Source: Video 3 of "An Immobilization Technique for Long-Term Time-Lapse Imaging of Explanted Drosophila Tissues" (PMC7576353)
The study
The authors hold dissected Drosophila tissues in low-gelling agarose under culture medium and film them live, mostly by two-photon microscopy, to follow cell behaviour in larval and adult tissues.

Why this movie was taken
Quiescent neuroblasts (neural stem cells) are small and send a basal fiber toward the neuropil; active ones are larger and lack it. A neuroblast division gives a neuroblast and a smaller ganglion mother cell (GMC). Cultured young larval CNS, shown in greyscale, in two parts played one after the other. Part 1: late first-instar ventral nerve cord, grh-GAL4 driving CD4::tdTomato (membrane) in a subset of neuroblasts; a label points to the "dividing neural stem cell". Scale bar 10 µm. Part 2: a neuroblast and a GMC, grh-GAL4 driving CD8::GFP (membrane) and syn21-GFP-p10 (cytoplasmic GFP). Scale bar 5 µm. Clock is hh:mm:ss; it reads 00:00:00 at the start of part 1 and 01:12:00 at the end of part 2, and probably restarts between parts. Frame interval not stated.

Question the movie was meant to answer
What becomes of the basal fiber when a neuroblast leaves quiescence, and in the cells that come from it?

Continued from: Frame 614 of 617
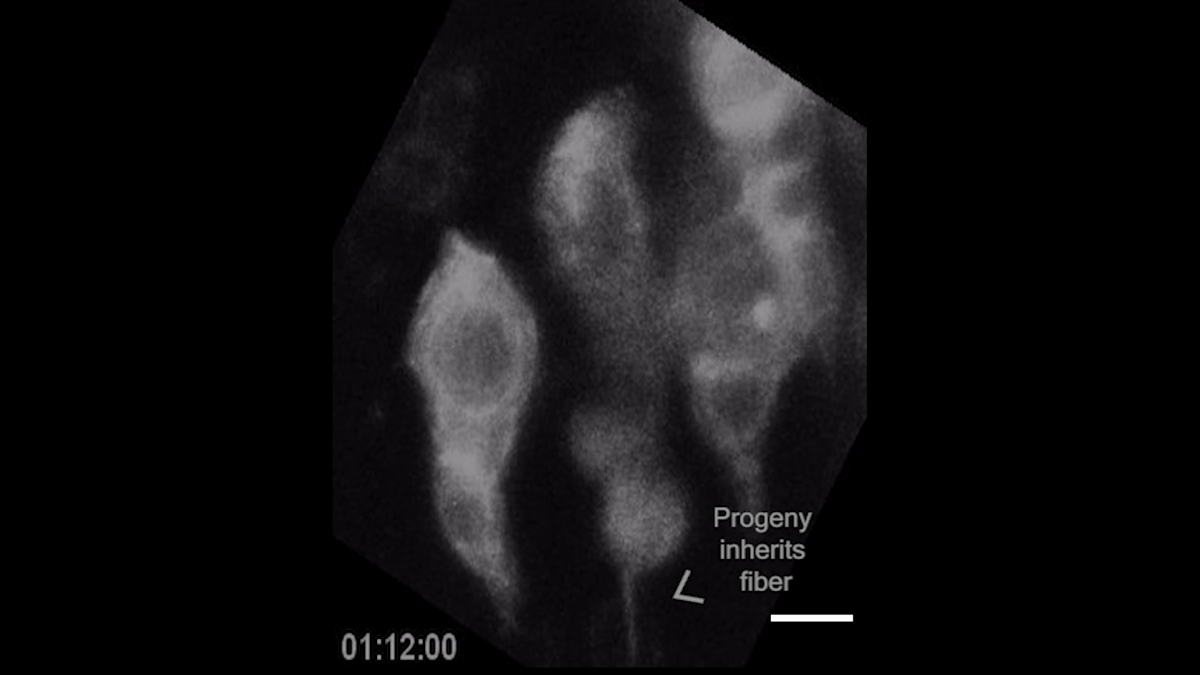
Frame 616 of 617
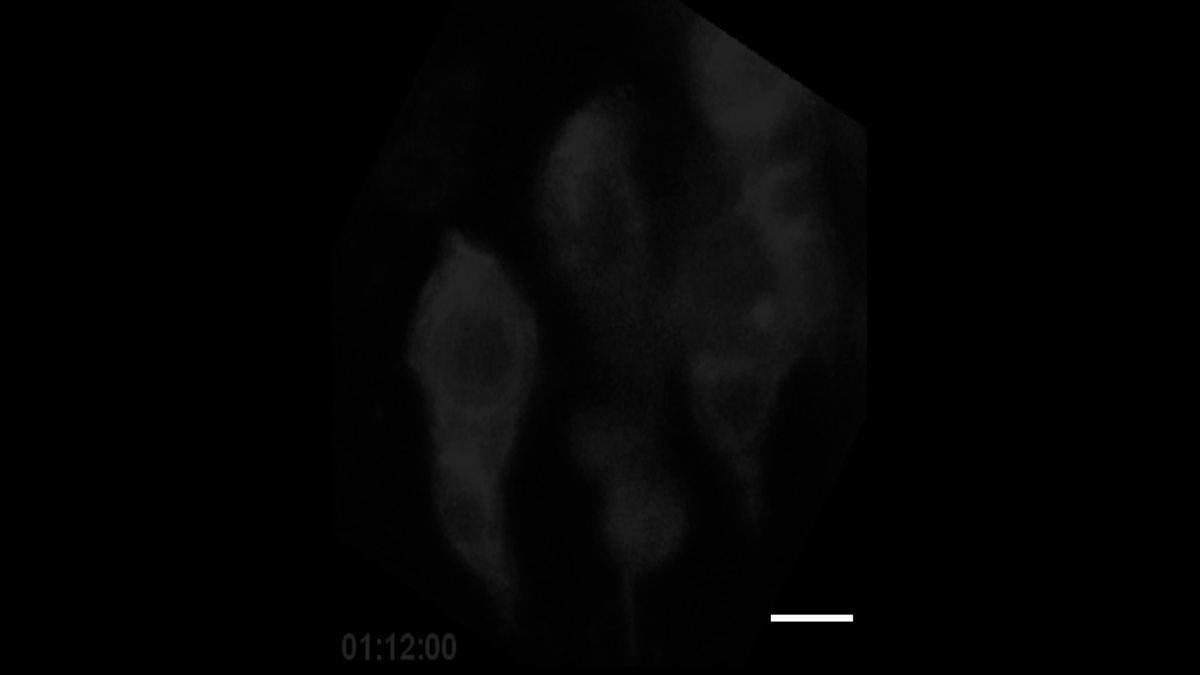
The two GMC daughters, the inherited fiber and the neighbouring neuroblast–GMC pairs have not changed: the clock still reads 72 minutes and the same held image is fading almost to black, so no biological time has passed and the dimming says nothing about GFP levels or the fiber's stability. Even in this faint image the fiber still joins the basal daughter, with none seen leaving its sibling.

The movie's answer therefore stands as before. The neuroblast loses its fiber by handing it to the GMC, and a GMC in another lineage hands its fiber to one daughter, each time with a furrow forming above the fiber's base. The weakest link is now the join between the two lineages, since no single fiber was followed through both divisions. What the daughter finally does with the fiber is beyond what was filmed.

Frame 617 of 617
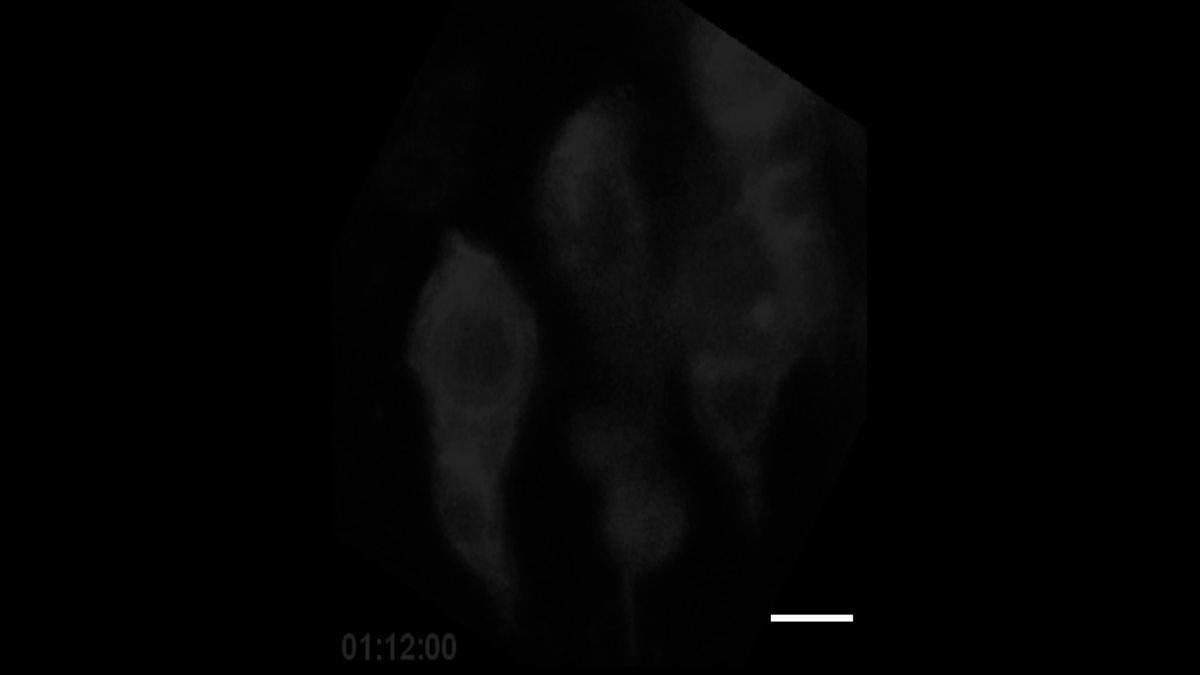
The two GMC daughters and the fiber are unchanged: the clock still reads 72 minutes on the same held image, now at its dimmest in the edited fade, so no biological time has passed and GFP has not been lost.

The fiber still leaves only the basal daughter. The two cells are close in size, about 4.5 and 5 µm, which suits the roughly equal terminal division known for most GMCs better than the unequal division of a neuroblast. Faint, diffuse GFP between the neuroblast's base and the upper daughter has no clear cell outline. It is probably out-of-focus neuroblast or its newer GMC, and it was already separate from the fiber-bearing GMC before that cell furrowed, so it does not weaken the upper daughter's origin.

The movie thus ends with the fiber handed on at each division, staying with the basal cell. Whether that cell later retracts it or reuses it as a neurite was not filmed.

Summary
Quiescent neuroblasts hold a basal fiber; in other work, feeding and insulin signalling reactivate them. In part 1, which the opening card presents as the birth of the first GMC after reactivation, a large neuroblast still bears its fiber at 0 minutes. It rounds up by 4 minutes, lengthens by 8, and by 10–12 minutes has a broad apical lobe and a small basal lobe, with the waist above the fiber's base. From 16 minutes a sharp step in CD4::tdTomato separates neuroblast from GMC. The GMC tapers into the fiber, traceable past 46 minutes; at 58 minutes the distal part is barely detectable.

Part 2, another lineage, starts with a GMC already holding a fiber below a fiberless neuroblast, which itself pinches at its base at 4 minutes and probably adds a second GMC without a fiber. The first GMC's nucleus stays visible until 34 minutes. From 38 minutes membrane gathers at both ends, and by 56–64 minutes the cell is one compact body. At 68 minutes it has lengthened to about 10 µm and furrowed; at 72 minutes two similar-sized cells lie there, the fiber on the basal one. Furrow placement above an anchored fiber probably explains both inheritances; spindle and actomyosin were not labelled.

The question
Largely answered. The neuroblast loses its fiber by passing it to the GMC at division, without visible retraction or severing (frames 197, 241, 243, 276 and 311). A GMC then passes its fiber to one daughter, with elongation and furrowing caught at 68–70 minutes (frames 493, 531, 533 and 557). Abscission is unresolved in both, and in part 1 the fiber's far end fades. A later review gives the study's conclusion as the same, contrasts it with the older view that the fiber is retracted before division, and asks for confirmation in intact larvae (PMC10913722). The full route joins two lineages. Whether the last daughter retracts the fiber or reuses it as a neurite was not filmed.

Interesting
First, the GMC's membrane clumps lie apically and basally at 46 minutes, close to the fiber's axis, yet at 68 minutes the cell divides roughly 25–35° off it. The fiber may bias the spindle without fixing it, while still leaving its base wholly in one daughter. Confidence is low to moderate, from one cell seen in projection or one plane. Test: label microtubules and centrosomes, then cut the fiber by laser before mitosis.

Second, neighbouring tapered cells, probably GMCs under their own neuroblasts, keep nuclei through 72 minutes while the central GMC divides. GMC cycles may be staggered because neuroblasts reactivate at different times. The asynchrony is fairly clear; its cause is a guess. Test: film many lineages with a cell-cycle reporter and known birth times.

Third, CD4::tdTomato is much brighter in the neuroblast than in its GMC from 16 to 58 minutes. The neuroblast may retain most internal membranes, perhaps supporting regrowth; in other work, dividing neuroblasts keep the larger share of endoplasmic reticulum (PMC4554919). Confidence is low, since focus and cell thickness also affect brightness. Test: measure whole-cell volumes with endoplasmic reticulum, Golgi, endosome and lysosome markers through division.

